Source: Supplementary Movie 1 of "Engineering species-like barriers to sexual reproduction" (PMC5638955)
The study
The authors engineer budding yeast (Saccharomyces cerevisiae) to carry a dCas9-based transcriptional activator whose guide RNA targets the wild-type promoter of the actin gene ACT1. The engineered strain's own ACT1 promoter has a one-base deletion so that the activator does not act on it. They test what happens when this strain mates with other strains.

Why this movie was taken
To follow individual mated cells live in two crosses, each between an RFP+ MATα and a GFP+ MATa strain. Right: the engineered strain crossed with a strain carrying the wild-type ACT1 promoter, so the activator meets its target. Left: a control cross in which the activator is not directed at a wild-type ACT1 promoter (exact control genotype not stated for the movie). Transmitted light with GFP (green) and RFP (red/orange) overlaid; cells with both, which look yellow to orange, are expected to be diploids. Cells mated for 2 h, then were put in a microfluidic plate in dropout medium that selects for diploids. Imaged every 6 min for 20 h; no clock is printed. Scale bars 20 µm.

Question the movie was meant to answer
How do the diploid cells from each cross grow, divide and look over time, and do the two crosses differ?

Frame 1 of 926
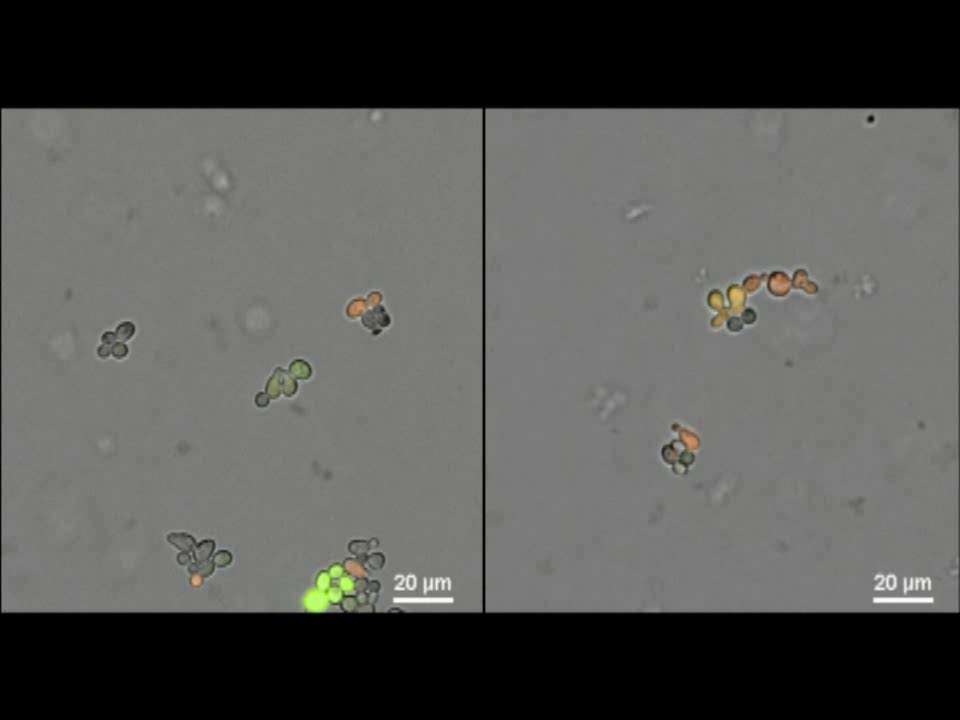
Each panel holds budding yeast shortly after mating. MATa and MATα cells exchange pheromones, grow toward each other and fuse, and the zygote then buds off diploid daughters. Budding depends on actin: cables guide secretory vesicles to the growing bud, while cortical patches drive endocytosis. Yeast normally keeps actin within a narrow range, and even modest excess harms many sensitized strains (PMC3583461). In the experimental cross, fusion should bring the dCas9 activator to the partner's intact wild-type ACT1 promoter. The engineered parent had escaped activation because a one-base deletion protects its own copy. The movie asks whether the resulting actin overexpression stops the hybrid from growing, compared with the control.

At this point both crosses are small mixtures of mated and unmated cells. In the experimental cross, one cluster contains cells carrying GFP and RFP together, so their parents' cytoplasms have probably mixed; they adjoin RFP-only cells that are probably unmated MATα. In the control, a central group includes tapered cells with weak GFP and perhaps some RFP, which could be mating projections or a zygote, and a cluster at the edge has very strong GFP, as expected of MATa haploids. Many other cells show little of either reporter. One frame cannot show who is growing, and no difference between crosses can be claimed yet.

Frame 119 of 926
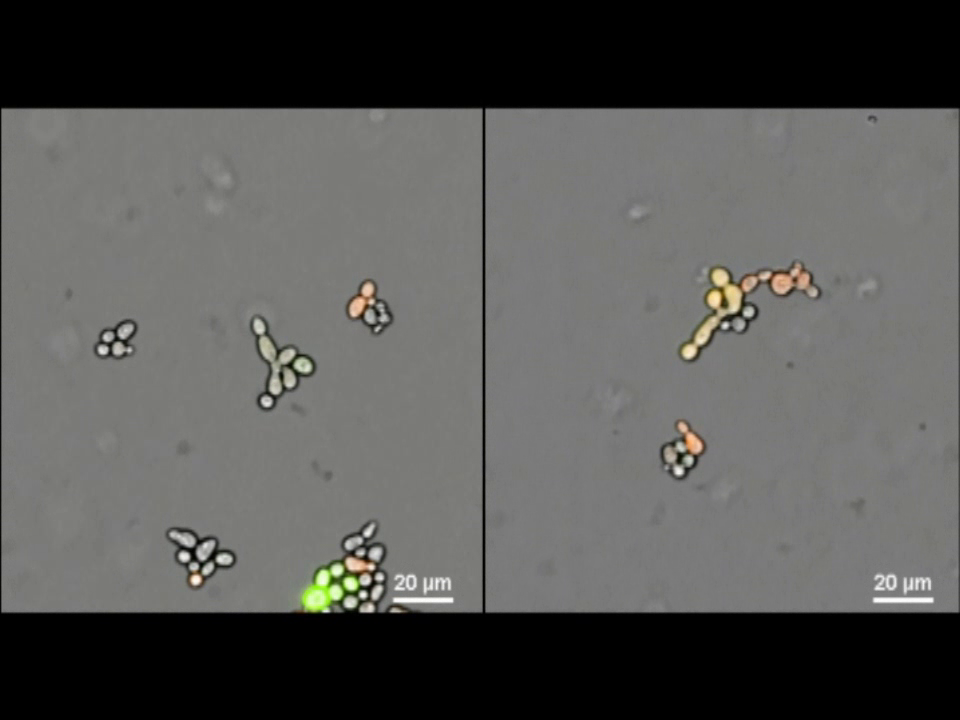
Over roughly the first two and a half hours, the mated cells in both crosses grow by budding, so any actin excess has not yet stopped polarized growth in the hybrid. In the experimental cross, the cell carrying GFP and RFP first lengthens its existing bud into a long daughter. That daughter then makes a round bud at its far tip while a second bud swells from the other side of the group, so actin-guided delivery of secretory vesicles to the bud evidently still works. The control's tapered pair does much the same, sending out a long bud that then buds at its own tip, which favours a zygote over unfused mating projections. Because both first daughters are elongated, that shape is not yet a sign of actin toxicity.

Many RFP-only and unlabelled cells add only small buds, probably haploids using stored nutrients. The activator may need more time to raise actin to harmful levels. The paler reporters partly reflect a focus change, so they cannot be read as dilution.

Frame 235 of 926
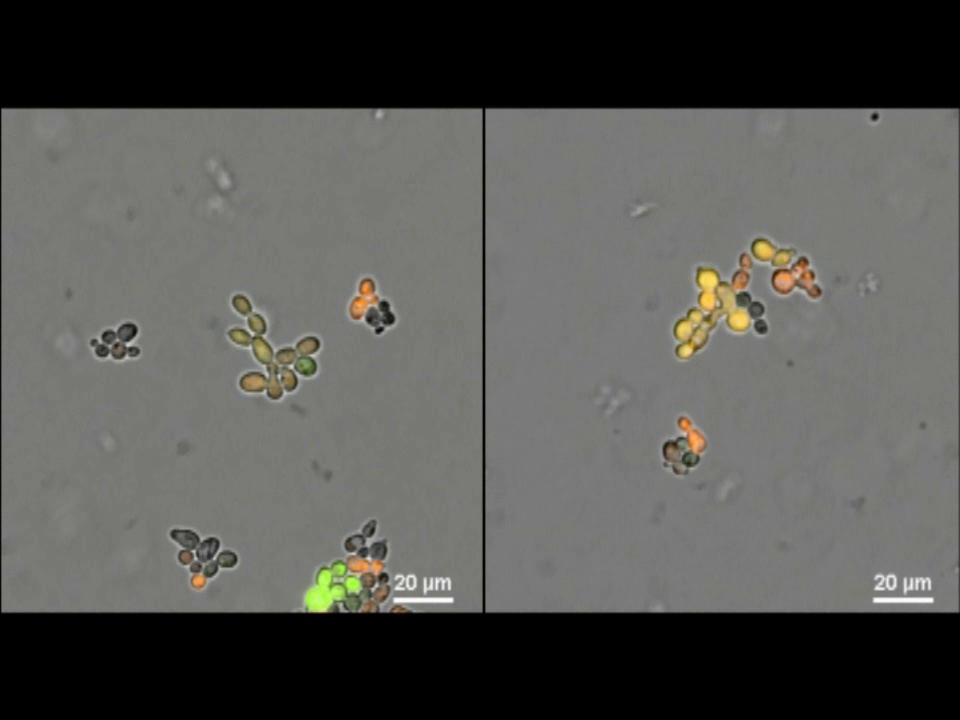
Diploids in both crosses are still dividing about five hours in, but their growth is starting to take different shapes. In the experimental cross, the zygote group's upper daughter starts a bud at about 2.7 h. A second, new bud then appears where that daughter meets the zygote and swells into a round cell. At about 4.1 h the upper daughter comes free within one interval, carrying its own bud, and that bud buds in turn. The cells at the far end add further buds, and the zygote itself pushes out a new one that swells quickly into a large sphere. Bud emergence and cell separation therefore still work. Several of these daughters are rounder and more varied in size than the evenly oval control diploids. Excess actin could be weakening polarized delivery so that growth spreads over the whole surface, but that is a guess from few cells, and rounding could also be ordinary maturation.

The control family now clearly carries both reporters in most cells, supporting a zygotic origin; one adjoining GFP-dominant cell is probably an unmated MATa. Most RFP-only and unlabelled cells hardly grow, as expected if the dropout medium starves haploids.

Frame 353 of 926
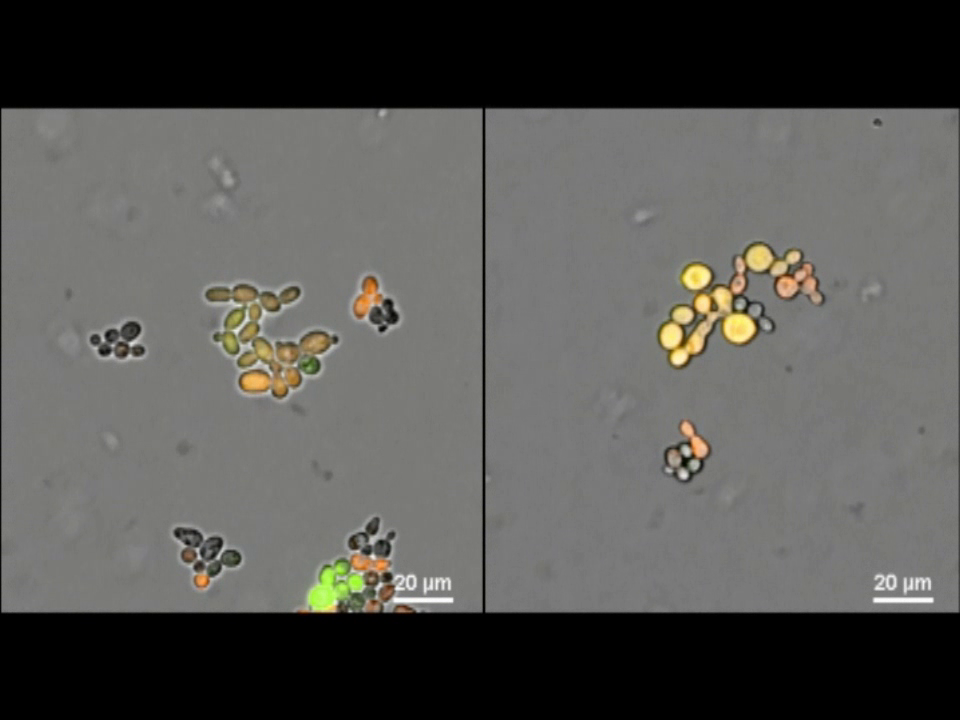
Between about five and seven and a half hours, the two crosses clearly diverge: the experimental diploids keep gaining volume but almost stop producing daughters. The round daughter beside the zygote swells steadily from about 8 to 11 µm across without a visible new bud. The upper round cell separates from the zygote group early on and also enlarges, while its small bud-like tip fails to develop, and the cells at the far end round up. In the outlying pair, the bud that was already present fills out into a small third cell, but the largest cell then only swells, from about 6–7 to 9 µm. Biosynthesis therefore continues, while most new bud emergence fails.

Uniform swelling is what we would expect if excess actin disrupted the cables and vesicles fused all over the cortex. Yeast lacking cables or F-actin also grows isotropically (PMC2440520), though actin is not imaged here. This makes ordinary maturation a less likely explanation for the earlier rounding.

The control diploids keep budding into chains of oval cells and start new small buds. One becomes large too but stays oval, so size alone is not the difference. The mostly static haploid neighbours suggest that swelling is not a general effect of the medium.

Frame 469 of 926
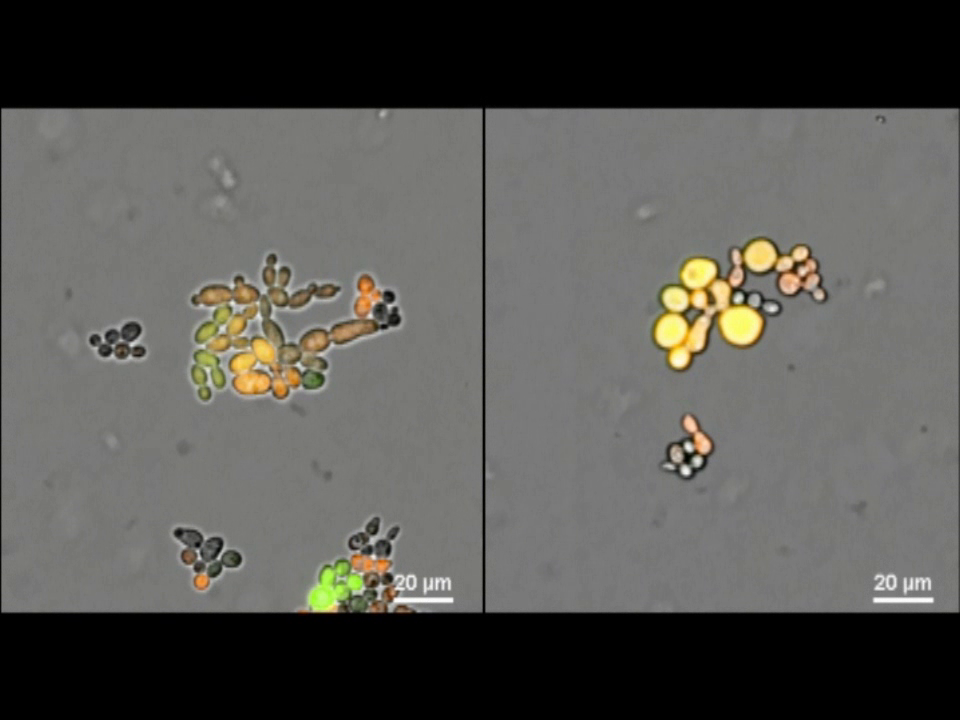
The experimental diploids are now locked in growth without division. Between about 7.5 and 10 hours I see no new daughter form or separate, yet the sphere beside the zygote widens steadily from roughly 11 to 14 µm, about doubling its volume. The upper daughter broadens from about 9.5 to 12 µm into a lopsided shape without forming a necked bud, and the cells beside and below it also swell. The outlying round cell near the RFP-rich cells also widens, from about 9 to 11 µm, while its two small daughters hardly change.

Wall, membrane and protein synthesis evidently continue, and the swollen cells stay intact. Their strong GFP and RFP signal fits reporter build-up without dilution into daughters. The block therefore probably lies in polarizing growth, as excess actin would predict. The morphogenesis checkpoint, which delays mitosis in yeast when actin or polarity fails (PMC7876276), could contribute.

The control diploids bud from several chains at once, with one long daughter reaching the neighbouring RFP group. Nutrients and selection therefore still permit division, while most haploids remain static.

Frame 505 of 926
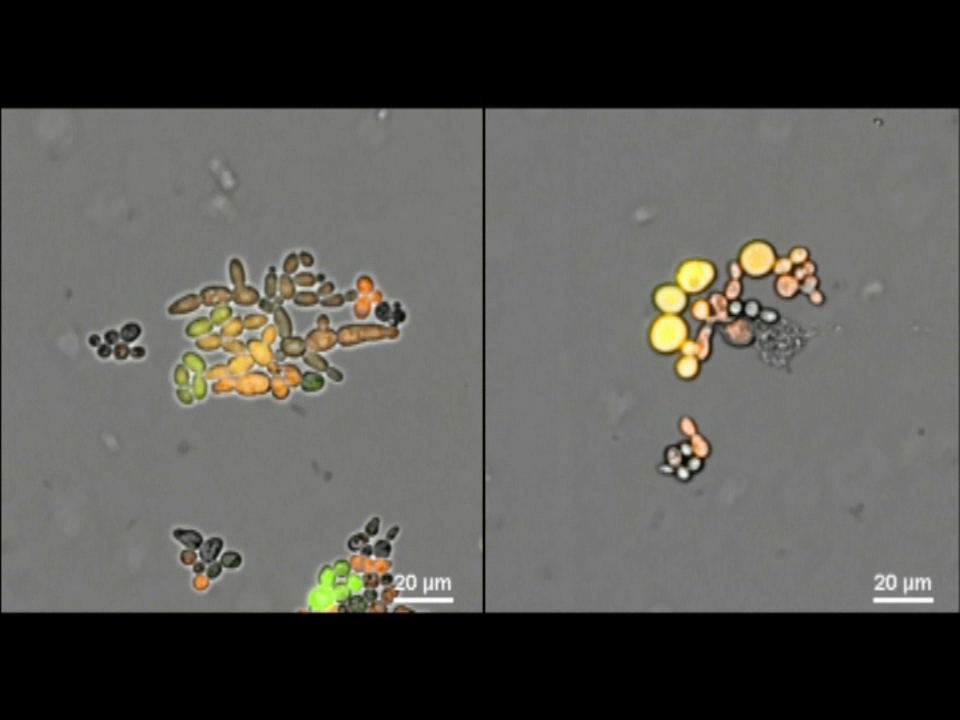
Around ten hours in, the largest experimental sphere bursts, turning blocked division into cell death. It is intact and tense, then within about one imaging interval its granular contents lie outside it and its body has shrunk, as expected when turgor is lost and the stretched wall recoils. GFP disappears almost at once, while RFP lingers briefly in the expelled material and longer in the remnant, so RFP is probably retained better there. Weakened wall deposition, caused by actin disruption, is a likely reason. Yeast budding without F-actin is also fragile and lyses (PMC2440520), but neither wall nor actin is imaged here.

The zygote and its tapering arm lose GFP and volume in the same step, while the adjoining spheres stay bright. The zygote was therefore probably still continuous with the burst sphere, making that sphere an unseparated bud rather than a finished daughter; simultaneous damage is less likely. Incomplete cytokinesis would fit excess actin.

Division is not wholly blocked, though: from about 10.5 h a new small bud emerges beside the cell at the far end of the group and keeps both reporters. The control diploids remain intact and extend new oval buds.

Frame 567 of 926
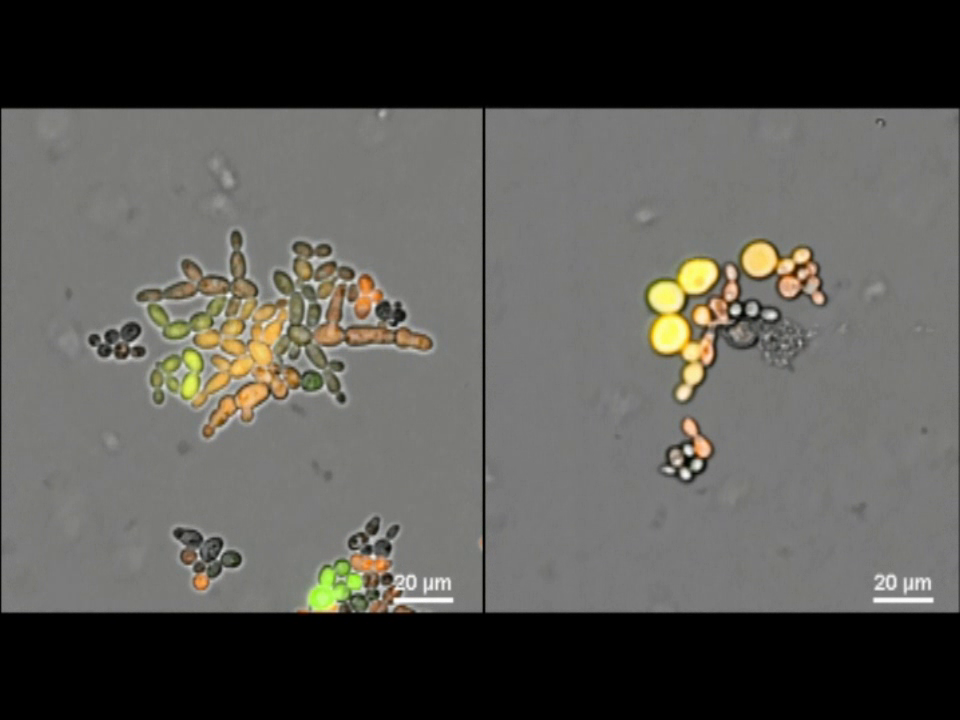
The experimental diploids are still mostly enlarging rather than dividing, but the block is not absolute. The surviving spheres stay intact and widen to about 12–14 µm, the middle one most clearly, so synthesis and turgor continue. The smaller cell below them is the exception. The bud that had just appeared on its inner side swells into a round cell, and from about 11.7 h a second, necked bud grows at its free end. Its actin may be less raised, perhaps through uneven activator expression, but neither is imaged here. The burst sphere's remnant loses its last RFP and does not recover, confirming its death.

The control diploids bud from many tips, and their chains spread outward. Several long daughters carry buds at their ends, so elongated cells remain able to divide. GFP-dominant ovals also multiply in the selective medium, so they are probably diploids with uneven reporter levels, whereas the dark GFP cell beside them stays static, as expected of a haploid.

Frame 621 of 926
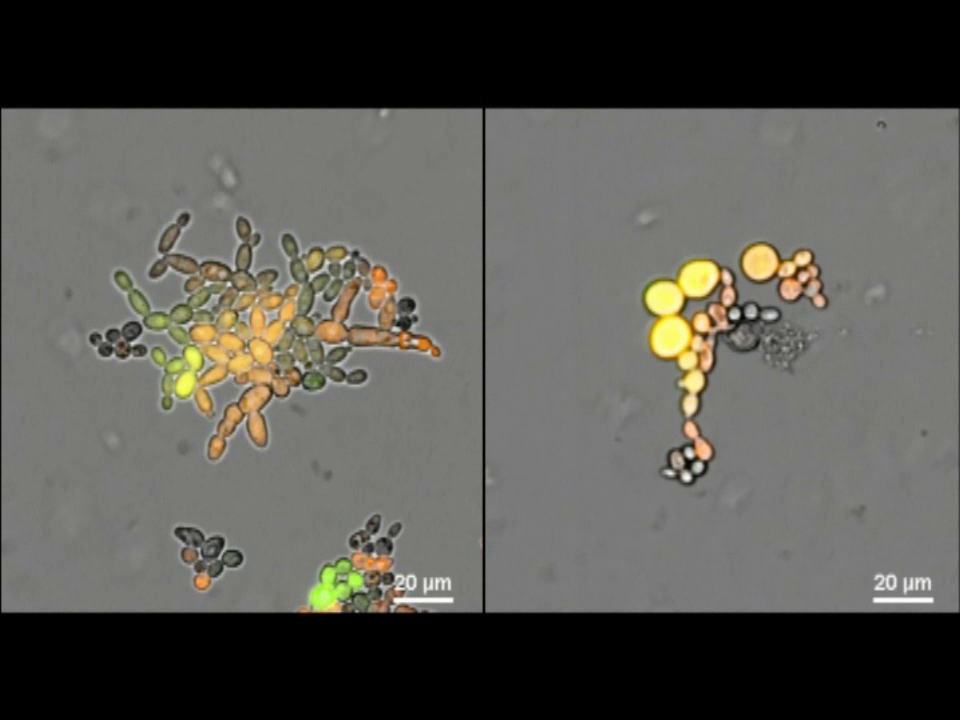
The two crosses keep diverging, with control diploids multiplying while most experimental diploids only enlarge. In the control, the large cell at the lower edge extends a short bud into a full-length oval daughter within about an hour, and the outer chains pivot outward as their end cells bud again. Polarized growth is therefore still fast there.

The control is not free of cell loss, however. At about 13.1 hours, the cells at the end of its long RFP-rich arm shrink within about one imaging interval, leaving clear gaps between them while their RFP becomes more concentrated, and they do not refill. They have probably lost water and turgor without spilling visible contents, unlike the burst experimental sphere. The cause is unknown, and the rest of the family keeps dividing.

In the experimental cross, the three bright spheres widen only slightly and make no buds. The smaller lineage below them is more active. Its necked bud fills out until the chain reaches the RFP-only neighbour, and another small cell with both reporters emerges at the inner end of the chain at about 12.5 h. From about 13.2 h, the cell in the middle of the chain starts a small side bud as well. That lineage thus still chooses new bud sites, but remains far slower than the control.

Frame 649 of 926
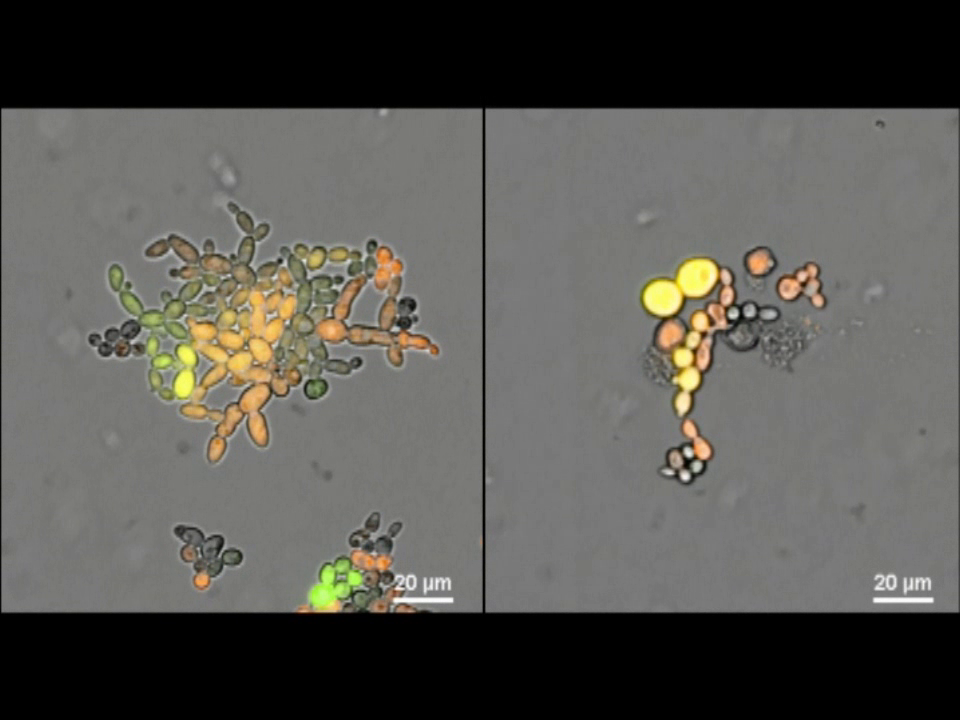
Bursting is becoming a repeated fate of the swollen experimental diploids. At about 13.5 hours the lowest of the three bright spheres, by then 14–15 µm across, ruptures within one imaging interval. By the next interval the outlying round cell of about 12 µm has followed. Each recoils to roughly 10 µm beside its granular contents. GFP vanishes first, while RFP stays in the remnants and fades from the debris. Similar-sized spheres survive, so local wall weakness probably matters as well as size. This strengthens the idea that continued synthesis and turgor without proper polarized growth kill these cells, though neither actin nor wall is imaged.

The outlying cell's two small hybrid daughters disappear from its side in the same step, leaving only the RFP-only group next to them. They may have been thrown off and carried away by the rupture, or have burst with it through an open neck; RFP-bearing specks appear downstream, but their origin is uncertain. Either way, that branch of the hybrid family is gone. The lower chain keeps both reporters after its neighbouring sphere bursts, so its cytoplasm is probably sealed off. Its side bud stays small.

Control diploids keep extending and pivoting their chains, with no comparable bursting.

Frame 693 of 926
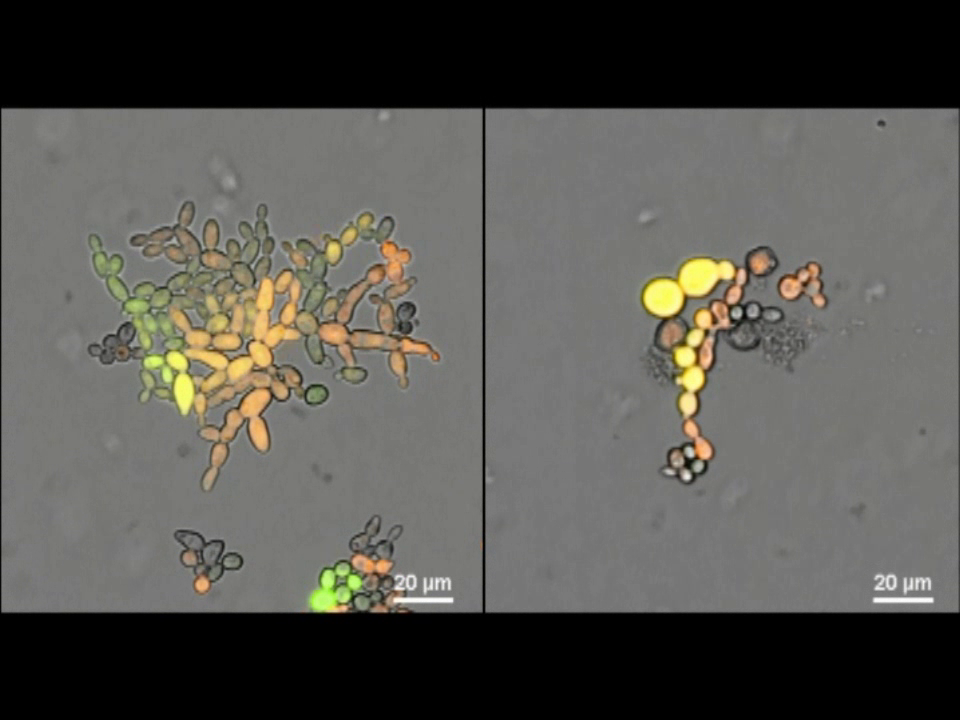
At about 15 hours, one of the two big surviving experimental spheres is budding, so even a greatly swollen hybrid can do more than enlarge. From about 14.5 h, a round outgrowth carrying both reporters emerges where the sphere meets the RFP-only chain, swells to about 5–6 µm and pushes that chain aside. The sphere can therefore still choose a site and make a neck, so polarity is probably weakened rather than lost. Whether this bud can separate is not yet shown. The other sphere only enlarges slightly, and the lower chain gains a little volume without a clear new daughter; its small side bud does not grow. The two recently burst cells keep losing RFP and do not recover.

The control diploids remain far more productive. The lower chain turns a barely visible tip bud into a full oval daughter within the hour and starts a side bud, while the outer chains add cells. This growth probably pushes neighbours apart, opening gaps as chains pivot outward. The dark GFP haploid stays unbudded.

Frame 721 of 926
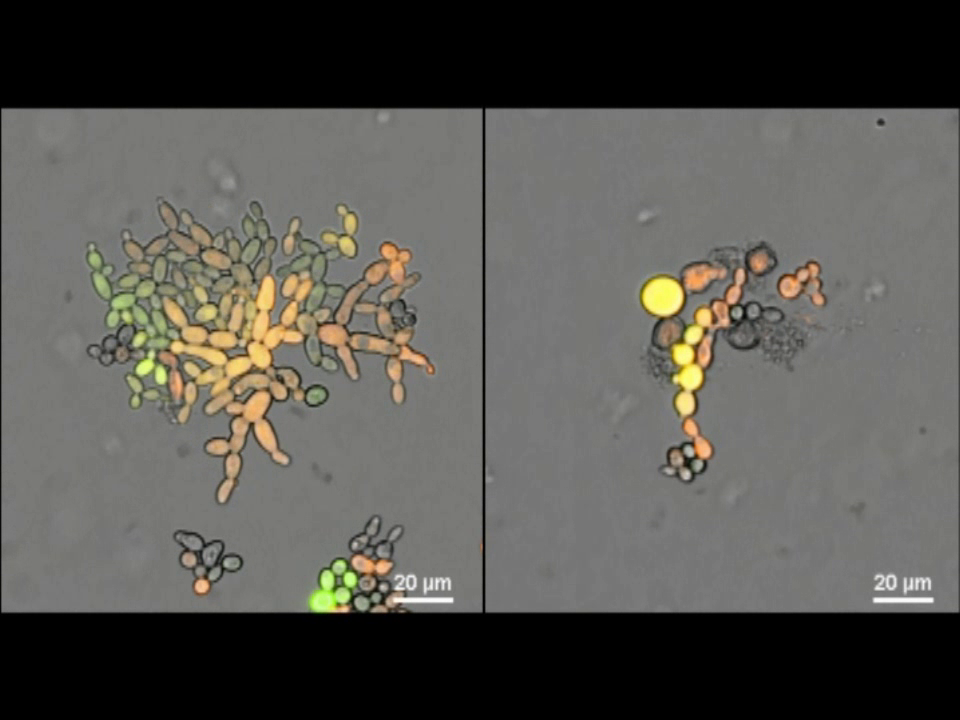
The budding experimental sphere bursts before its daughter becomes independent, answering the question left open at 15 hours. At about 15.3 hours, within roughly one imaging interval, the sphere and its bud lose GFP together and recoil into one shrunken, RFP-retaining remnant beside granular contents. The bud was therefore probably still open to its mother, so this sphere could start a bud but not finish division in time. The other large sphere stays intact at about 14 µm, and the lower chain fills out slightly without a clear new daughter.

The control now shows a burst as well. At about 15.1 hours its brightest, swollen, tapered cell and the cell joined to it lose GFP together, leaving narrow RFP-rich remnants and granules. Rupture is thus not unique to the experimental cross, and its cause here is unknown. In the same step, end cells leave the brighter upper chain without debris, probably carried off by flow. What differs is the outcome: the surrounding control diploids keep budding, and the long daughter at the lower edge starts a tip bud within the half hour.

